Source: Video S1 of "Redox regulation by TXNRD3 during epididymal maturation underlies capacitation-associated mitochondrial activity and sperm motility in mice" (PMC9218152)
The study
The authors compare sperm from wild-type mice and from mice lacking TXNRD3 (thioredoxin-glutathione reductase, Txnrd3-/-), before and after incubation under capacitating conditions, looking at sperm form, movement, thiol redox state and mitochondria.

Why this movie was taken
It is part of the flagellar waveform analysis. Sperm from the cauda epididymis were tethered by the head to fibronectin-coated dishes so that the tail beats in a plane. Four panels: wild type (wt) left, Txnrd3-/- right; non-capacitated top, capacitated (90 min in HTF medium at 37 °C) bottom. Non-capacitated sperm were filmed in HEPES saline, capacitated sperm in HEPES-buffered HTF. The image is transmitted light, grey scale, with no fluorescent marker. Original recordings were 2 s at 200 frames per second, at 37 °C; the playback speed of this file is not stated, and no clock or scale bar is visible in the frames shown.

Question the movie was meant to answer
How do the shape and tail beating of tethered sperm compare between the two genotypes, before and after capacitating incubation?

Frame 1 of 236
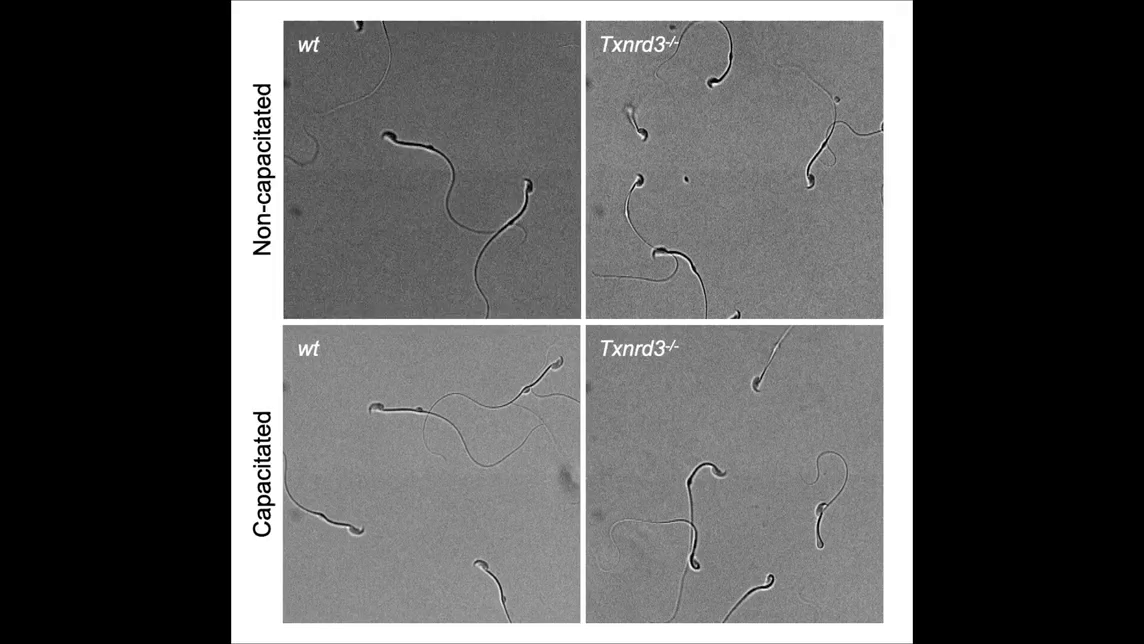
These are mouse sperm, each with a hooked head holding the DNA, a thicker midpiece whose mitochondria wrap the axoneme and outer dense fibres, and a long, thin principal piece. Dynein motors burn ATP to slide the axonemal microtubules, and that sliding becomes bends that travel toward the tip. From other work, bicarbonate-stimulated cAMP/PKA signalling and calcium entry through CatSper during capacitation can shift the beat to deeper, asymmetric bends. During epididymal transit, disulfides cross-link and stiffen the tail structures and mitochondrial capsule. TXNRD3 reduces disulfides, so its loss might alter that cross-linking; the tethered cells test whether form and beating suffer.

In non-capacitated wild-type sperm, a gently curved midpiece continues into smooth, alternating principal-piece bends, as expected of a beating flagellum, though one frame cannot prove motion. A swelling where the midpiece ends, probably a retained cytoplasmic droplet, occurs in both genotypes, so it does not by itself mark the mutant. Non-capacitated mutants look broadly similar, but in the capacitated mutant panel one midpiece arches sharply behind the head, and another cell appears folded into a hairpin with its head beside the midpiece–principal piece junction. Whether these bends are fixed or momentary must await later frames.

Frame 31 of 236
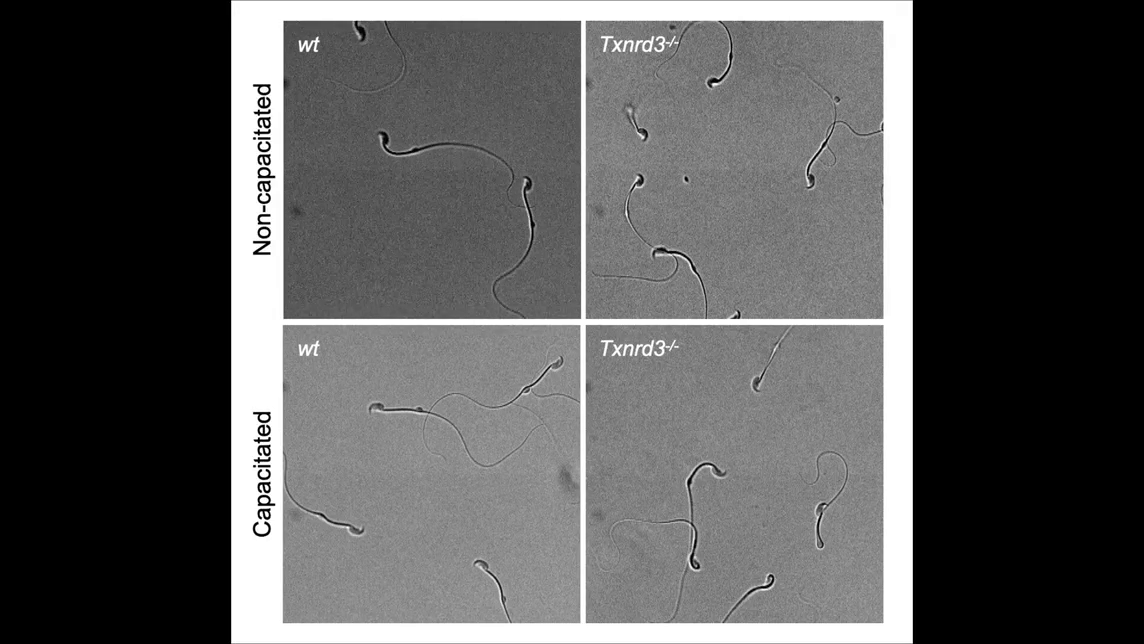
The non-capacitated wild-type sperm are actively beating, which settles the motion question for these cells. With the head held by fibronectin, each midpiece curves one way and then the other, the head rocks about its attachment, and bends formed near the head move down the thin principal piece toward the tip. Dyneins on opposite sides of the axoneme are probably taking turns to drive sliding, with basal anchoring and elastic resistance converting it into bends. The two best-seen cells each complete about three beats, one every eight or nine frames, yet hold different postures at the same moment, so they share a similar pace while each flagellum keeps its own phase. The midpiece is therefore flexible despite its cross-linked sheath, and the swelling moves with it, as a retained droplet would. Without a stated playback speed, this pace cannot be turned into a frequency in hertz.

Sperm in the other three panels, including capacitated wild type, hold identical shapes. Those clips are probably paused to play in turn, so this is not evidence of immotility, and the mutant bends remain unresolved.

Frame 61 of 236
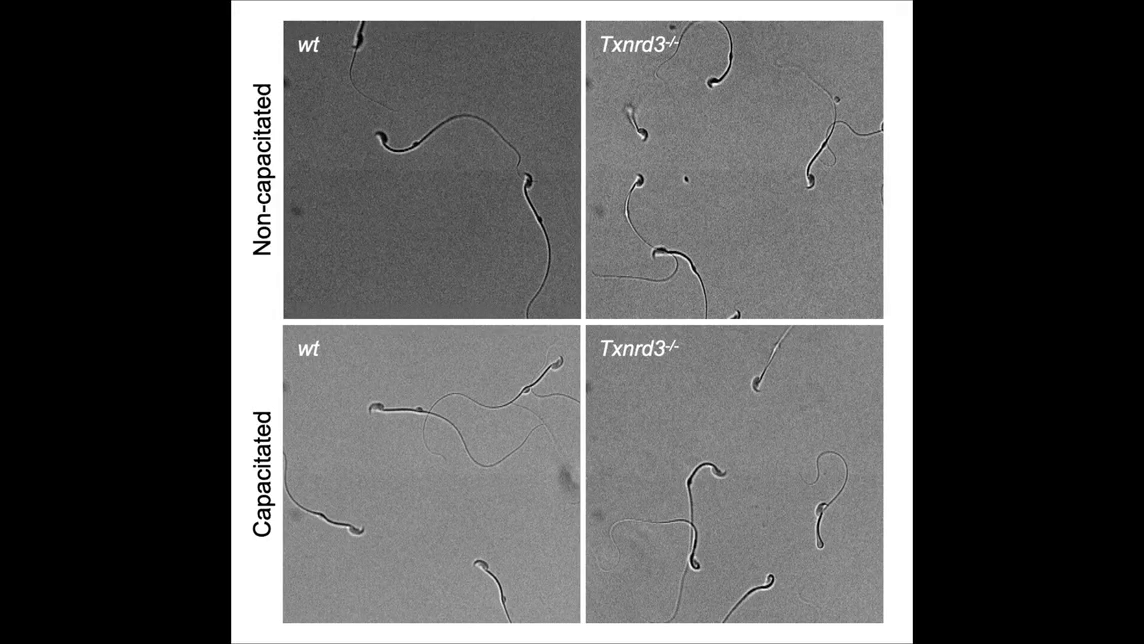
The non-capacitated wild-type sperm keep beating, at about nine to eleven frames per beat against eight or nine before. They are at most slightly slower, so their dyneins are still supplied with ATP, though the movie cannot say how much comes from midpiece mitochondria and how much from glycolysis in the principal piece. Bends form on both sides of each tail and travel toward the tip. The thin distal part recurves most tightly in several postures, probably because the outer dense fibres and fibrous sheath taper and resist bending less there.

One cell bends its midpiece into a deep arch just behind the head in more than one beat, while the head swings about its attachment, and straightens again each time. A tethered head cannot swim away, so the flagellum's forces turn it instead; the neighbour's tail tip, which sometimes reaches this head, might also nudge it. A sharp midpiece arch can therefore be a recurring phase of a normal beat, which weakens a single posture as evidence of a mutant defect. The hairpin is far more extreme. The other three groups still hold their shapes, so that comparison waits.

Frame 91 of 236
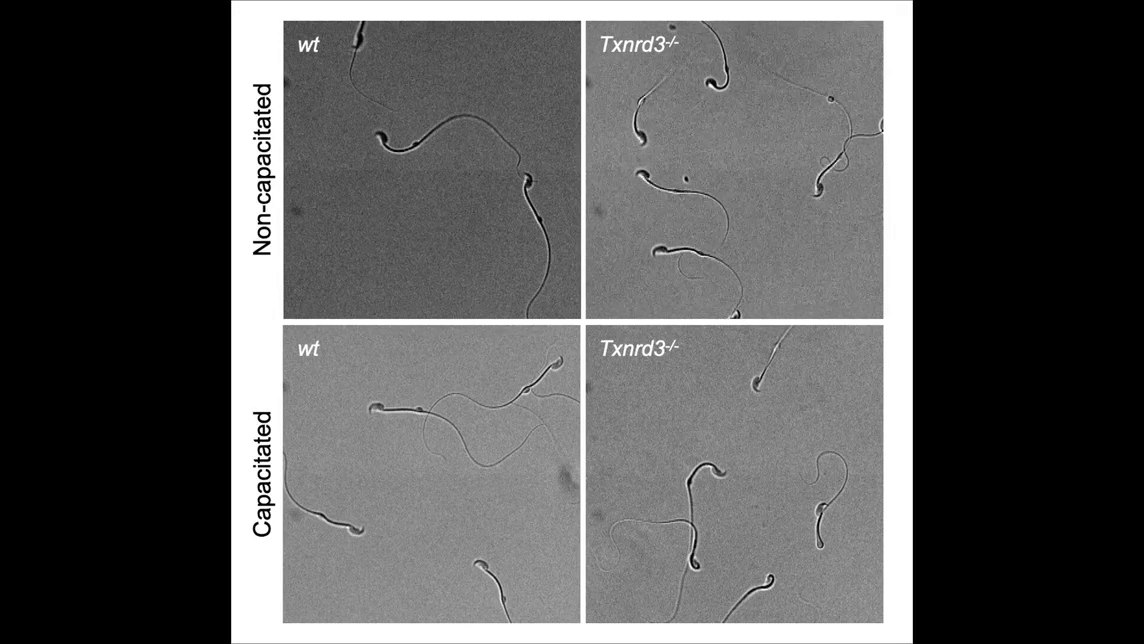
The non-capacitated mutant sperm beat vigorously, so without TXNRD3 these cells still assemble working axonemes and supply their dyneins with ATP. The wild-type cells now hold one pose, having stopped together mid-bend, which supports the idea that the clips play in turn rather than that those cells lost motility.

Mutant midpieces bend and recover. One curls into a deep J behind the head, turning the head about its attachment, then straightens; another alternates between an arch and a nearly flat shape, while a neighbour's tail sweeps from one side to the other. In each, the thin principal piece recurves distally, as in wild type. One midpiece blurs and then sharpens, so its beat probably leaves the focal plane at times. At the field edge, a thin principal piece beats directly beside what looks like a head, with no midpiece in view between them.

Any change in disulfide cross-linking has not locked these midpieces rigid, and their sharp bends are reversible. Two cells beat about every ten frames, much like wild type, whereas two others need about fourteen, so the mutants share no single pace. Stiffness cannot be judged here, and the capacitated hairpin remains untested because both capacitated groups are still paused.

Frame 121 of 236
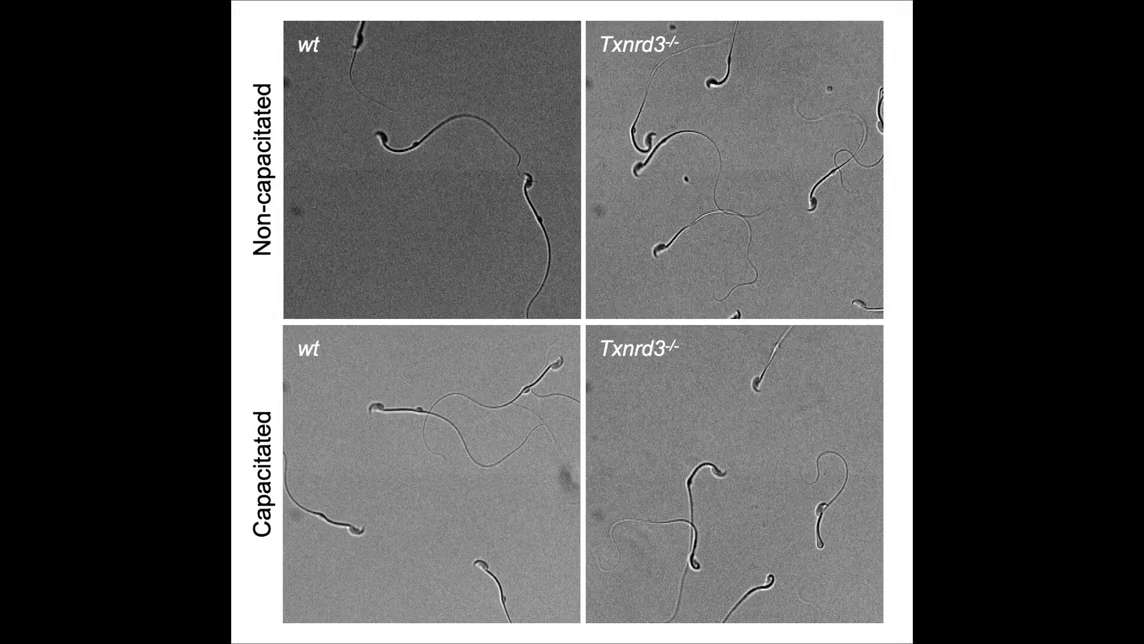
The non-capacitated mutant sperm keep up repeated, reversible bending, so their dyneins still have ATP. One midpiece hooks deeply, straightens and leans the other way, then hooks again while its head rocks on its attachment. A neighbour's thin distal tail coils almost into a loop, opens into broader waves and coils again.

The cell at the field edge, whose tail was already beating beside its head, now swings a folded arm into view. The arm is about as long as a neighbour's midpiece and ends in a tight loop around a dark spot, probably the droplet, while the thin tail leaves beside the head. The fold therefore probably lies where midpiece meets principal piece, much like the capacitated mutant's hairpin, and it stays closed through about two tail beats while the arm pivots. In mice lacking the outer dense fibre protein ODF4, hairpin sperm likewise retain a droplet near this junction and move the principal piece but not the midpiece (PMC9941515).

This fold was present without capacitating incubation, so hairpins need not depend on capacitation. Another sperm enters the field, so not every cell is tethered. The other groups remain paused.

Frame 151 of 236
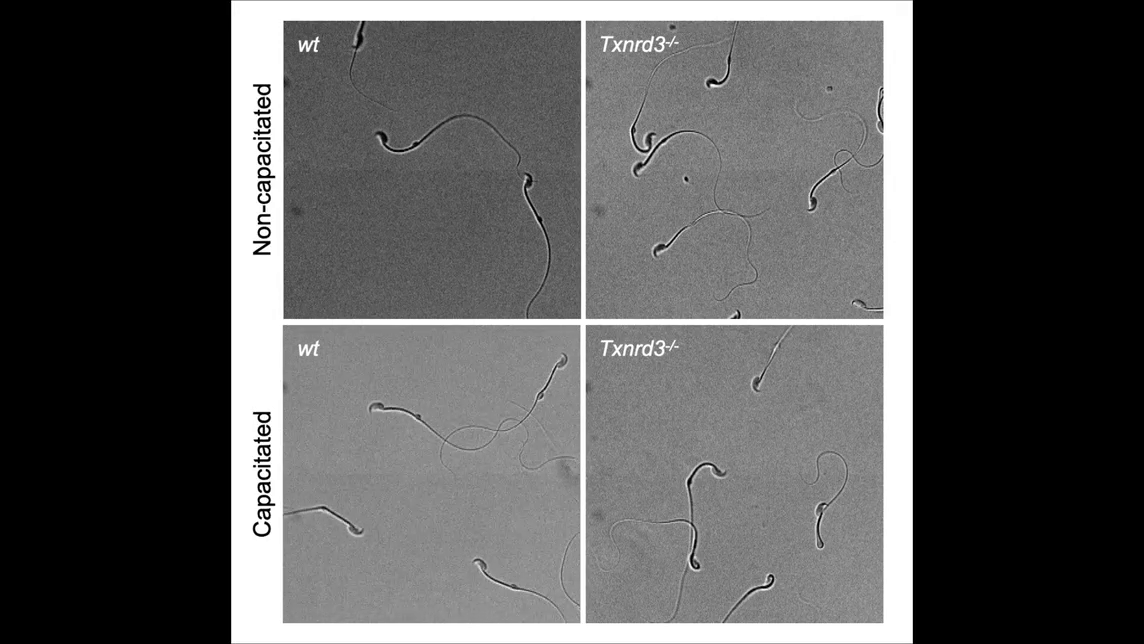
The capacitated wild-type sperm now beat, so after 90 minutes of capacitating incubation their axonemes still have ATP and their midpieces still bend and recover. One cell repeatedly arches its midpiece behind the head and straightens it, and the midpiece of another swings about its anchored head while its principal piece passes through broad S-shapes and deep bends. Their paces differ: the fastest beats about every six frames, the others about every seven to ten. In other work, bicarbonate nearly doubled the beat frequency of mouse sperm (PMC4354980), but the recording media also differ here.

In several postures the midpiece is fairly straight and the tail turns sharply near the droplet, where midpiece meets principal piece. Stiffness probably changes there, as the mitochondrial sheath gives way to the fibrous sheath. The droplet itself persists, so this incubation has not shed it from these cells.

Deep bends would suit the PKA- and CatSper-driven shift, but I cannot call this hyperactivation without measuring how unequal the two bends are. No wild-type midpiece here folds into a lasting hairpin, which makes the mutant folds more notable, though few cells are visible. Both non-capacitated groups are paused, and the capacitated mutants have yet to play.

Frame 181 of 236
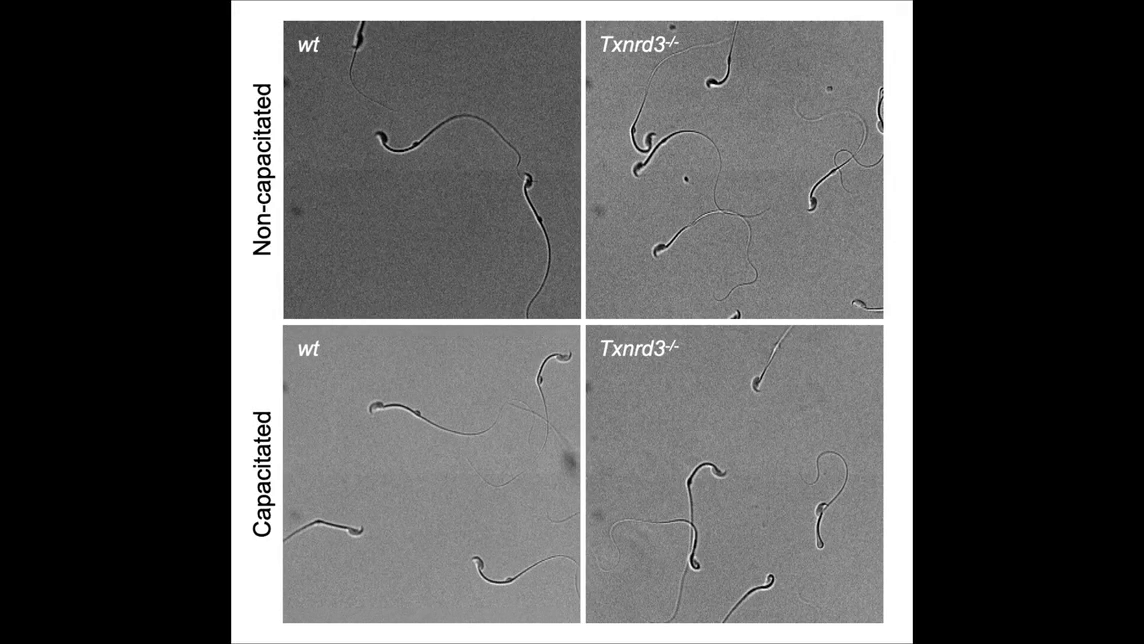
The capacitated wild-type sperm keep beating, and their midpieces flex to both sides. In the cell whose whole tail is easiest to follow, the midpiece passes from one curvature through the opposite one, straightens, then returns to the first. Two neighbours hook deeply behind the head, reverse and hook again, out of step with each other. Dynein activity probably switches between opposite sides of the axoneme, while the outer dense fibres and mitochondrial sheath supply elastic resistance.

The sharp angle near one cell's droplet almost flattens, tips slightly the other way and re-forms. It is therefore a flexible region that opens and closes, unlike the fold that seemed to persist in the non-capacitated mutant. In the first cell the droplet stays on the same side of the tail, suggesting that tethering prevents rolling and keeps this beat roughly planar.

Beating in both directions does not exclude hyperactivation, which depends on unequal bend sizes I have not measured. The capacitated mutants remain paused.

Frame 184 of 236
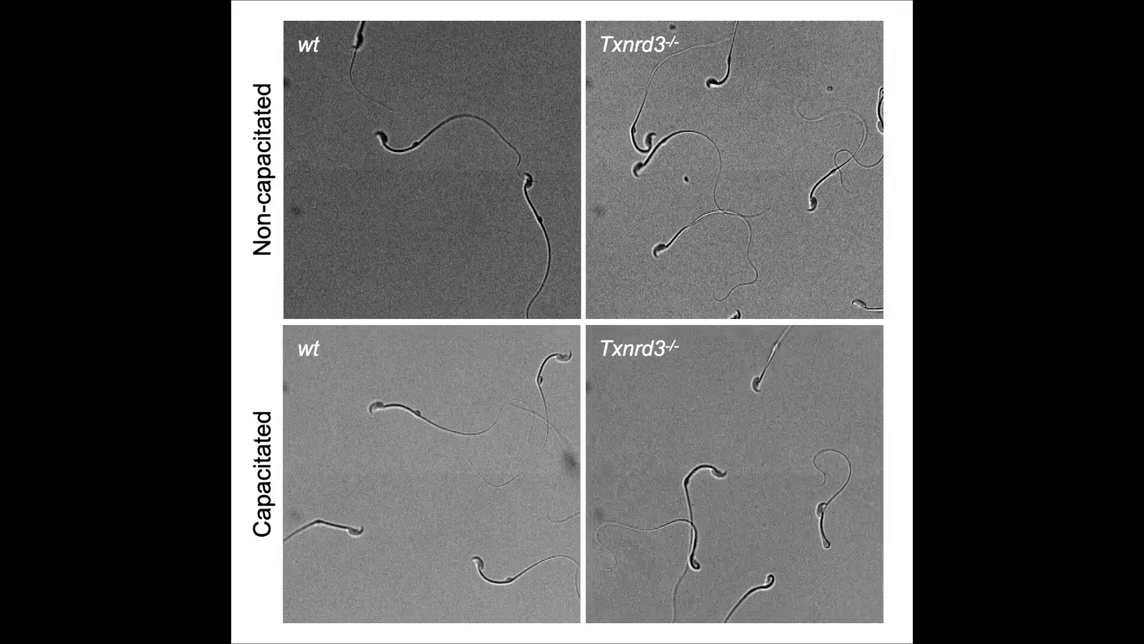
Capacitated mutant sperm now start to beat, so their earlier stillness was a paused clip, and the moving cells' dyneins still have ATP after the 90-minute incubation. The hairpin cell is the most informative. Its principal piece changes its curl, and the folded arm swings slightly about the head, yet the fold does not open. The arm is nearly as long as a neighbour's midpiece and ends in a small bulb, so the bend probably lies at the midpiece–principal piece junction, around the droplet, with the head beside the proximal principal piece. Bending therefore continues beyond the fold, much as in the folded non-capacitated mutant. A mechanically weak junction, perhaps from altered disulfide cross-linking, could allow this, but adhesion between the apposed parts could also hold the hairpin shut.

Beside it, the arched midpiece broadens slightly as its droplet moves away from the head, and a neighbour's distal tail bend shifts outward, as expected of a wave travelling toward the tip. This is only a small part of the beat, so neither the fold's permanence nor hyperactivation can be judged yet. Capacitated wild-type sperm are now paused.

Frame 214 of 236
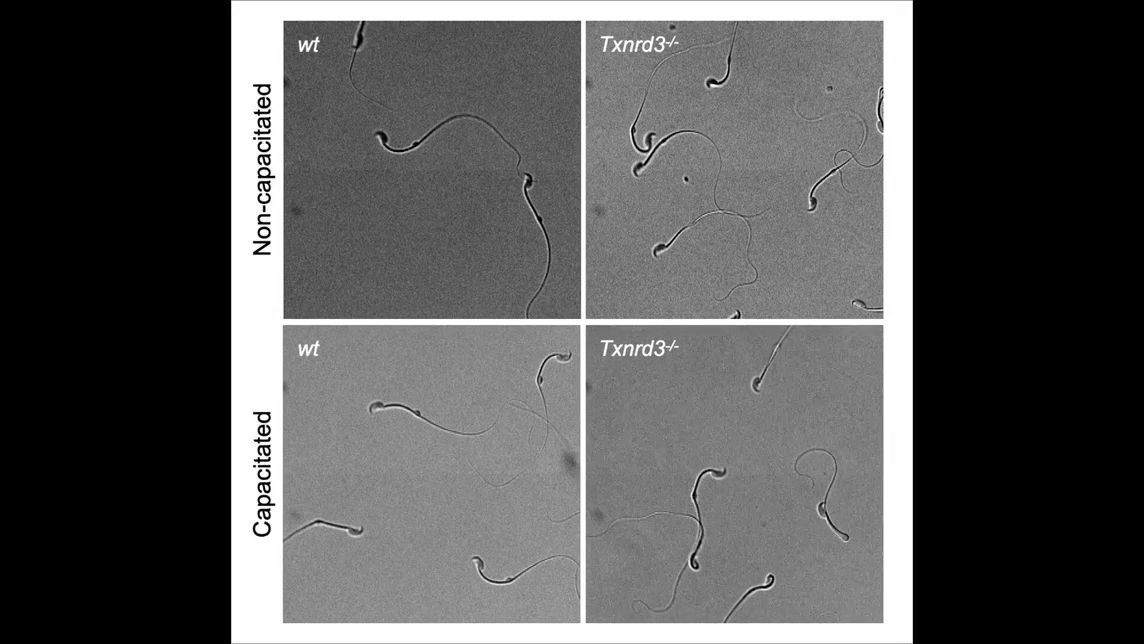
Three capacitated mutant sperm keep beating, and the hairpin now looks lasting. Its principal piece curls to one side, reverses and curls back more than once, yet the fold stays closed in every posture while the folded part swings once per beat as a unit. Dynein-driven bending therefore continues beyond the fold without prying it open. A missing or misplaced annulus produces hairpins at this junction in other mouse mutants (PMC11648301), and failed volume regulation makes sperm tails coil or angulate (PMC6066314); adhesion between the apposed parts could then hold the fold shut.

The neighbouring arched midpiece reverses its curvature, straightens and arches again, so that bend belongs to its beat. A third cell sends bends down a long tail that crosses this neighbour's, but its anchored end stays a small closed loop instead of showing the usual hooked head. That could be a head bent back or seen edge-on, or another fold. All three take about sixteen to nineteen frames per beat, slower than the six to ten of capacitated wild type if the clips play at equal speed.

Loss of TXNRD3 thus does not stop beating or fold every cell. The other groups remain paused.

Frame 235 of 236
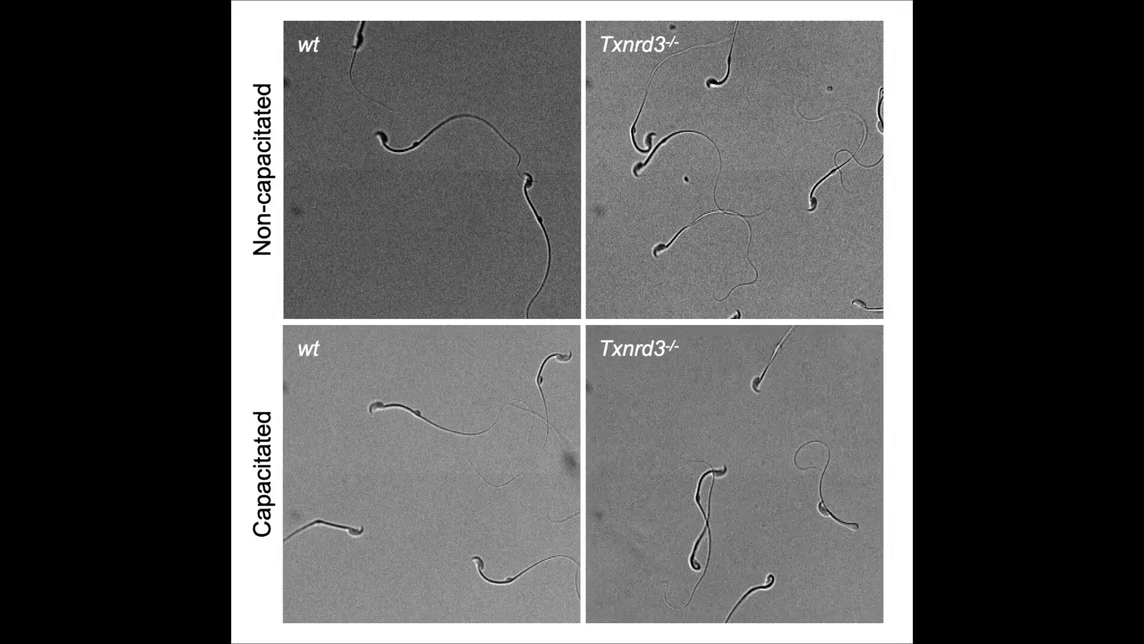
The folded capacitated mutant keeps its hairpin while its principal piece completes a little over one full swing. The tail curls to one side, opens into a gentle S, then forms a new bend nearer the head that shifts outward and ends as a loop near the tip. Dynein-driven waves therefore still travel past the fold, but the closed arm only pivots with the head, so much of their force probably turns the cell instead of opening the hairpin.

Next to it, the arched midpiece kinks near its droplet, straightens, bends slightly the other way and arches again, as its principal-piece bend moves toward the tip; its beat remains near twenty frames. The loop-ended cell keeps beating and its loop stays closed. Two cells whose tails leave the field barely move, their midpieces turning by no more than about three degrees, and could be immotile or stuck along the tail. One has an ordinary hooked head, so loss of movement need not go with folding.

Across the movie, TXNRD3 loss leaves beating possible, capacitated mutants beat more slowly than capacitated wild type, and persistent hairpins appear only in mutants, before and after capacitating incubation. So few cells cannot establish how common either difference is, or its cause.

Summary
Each tethered mouse sperm spends ATP through axonemal dyneins; the resulting sliding becomes bends that travel toward the tip, resisted by the outer dense fibres and by the mitochondrial and fibrous sheaths. Fibronectin holds the head, so beating rocks the cell about its attachment. The clips play in turn, and frame numbers are the only available time scale.

Non-capacitated wild-type sperm beat to about frame 61, once every eight to ten frames. Non-capacitated mutants then beat to about frame 121 with reversible midpiece bends, some cells as fast as wild type and others slower; one cell at the field edge stayed folded. Capacitated wild-type sperm beat next, to about frame 181, every six to ten frames, with midpieces arching, reversing and angling near the droplet. Capacitated mutants beat from about frame 183 to the end. One kept a closed hairpin while bends travelled along its principal piece, its neighbour arched reversibly, a third beat with a looped anchored end, and two barely moved. The axoneme can therefore work without TXNRD3, while some cells are abnormally folded, probably at the midpiece–principal piece junction.

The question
The movie answers partly. Both genotypes beat before and after capacitating incubation, and many mutant tails bend much like wild type. Two differences stand out. In form, persistent hairpins appear only in mutants: one capacitated cell (frames 183–235) and one non-capacitated cell cut off by the edge (frames 102–121), so capacitation is probably not required. In pace, the three beating capacitated mutants need sixteen to nineteen frames per beat, against six to ten in capacitated wild type, assuming equal playback speed. The authors' supplement reports the same direction, more weakly, after 90 minutes: 3.1 ± 0.7 Hz against 4.1 ± 0.8 Hz. Folding is not unique to mutants: a stationary wild-type cell in the companion free-swimming movie also looks sharply folded. With few cells per panel, this movie cannot establish how common folding is, whether amplitude differs, or whether hyperactivation is impaired.

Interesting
First, bends travel beyond the capacitated mutant's closed fold (frames 183–235). Sperm lacking ODF4 do the same, with a motile principal piece beyond an immotile, folded midpiece (PMC9941515), so distal dyneins may not need a straight midpiece. I am confident of the beating, less so of its origin. High-speed curvature tracing, plus demembranation and ATP reactivation, could show where waves start and whether membrane adhesion holds the fold.

Second, a capacitated wild-type tail bends sharply near its retained droplet, flattens and bends again (frames 151–181). This junction may be naturally compliant, so the mutant fold could exaggerate a normal weak point; annulus mutants also fold there (PMC11648301). The angle is clear; that link is speculative. Electron microscopy of the annulus, osmotic challenge and detergent removal of the membrane would separate structural weakness from swelling.

Third, two capacitated mutants, one beating and one nearly still, end in a small closed loop rather than the usual hooked head (frames 183–235). Each could be a bent-back head, another fold or an edge-on view. The loops are clear but their identity is not; DNA and mitochondrial dyes would identify the parts.

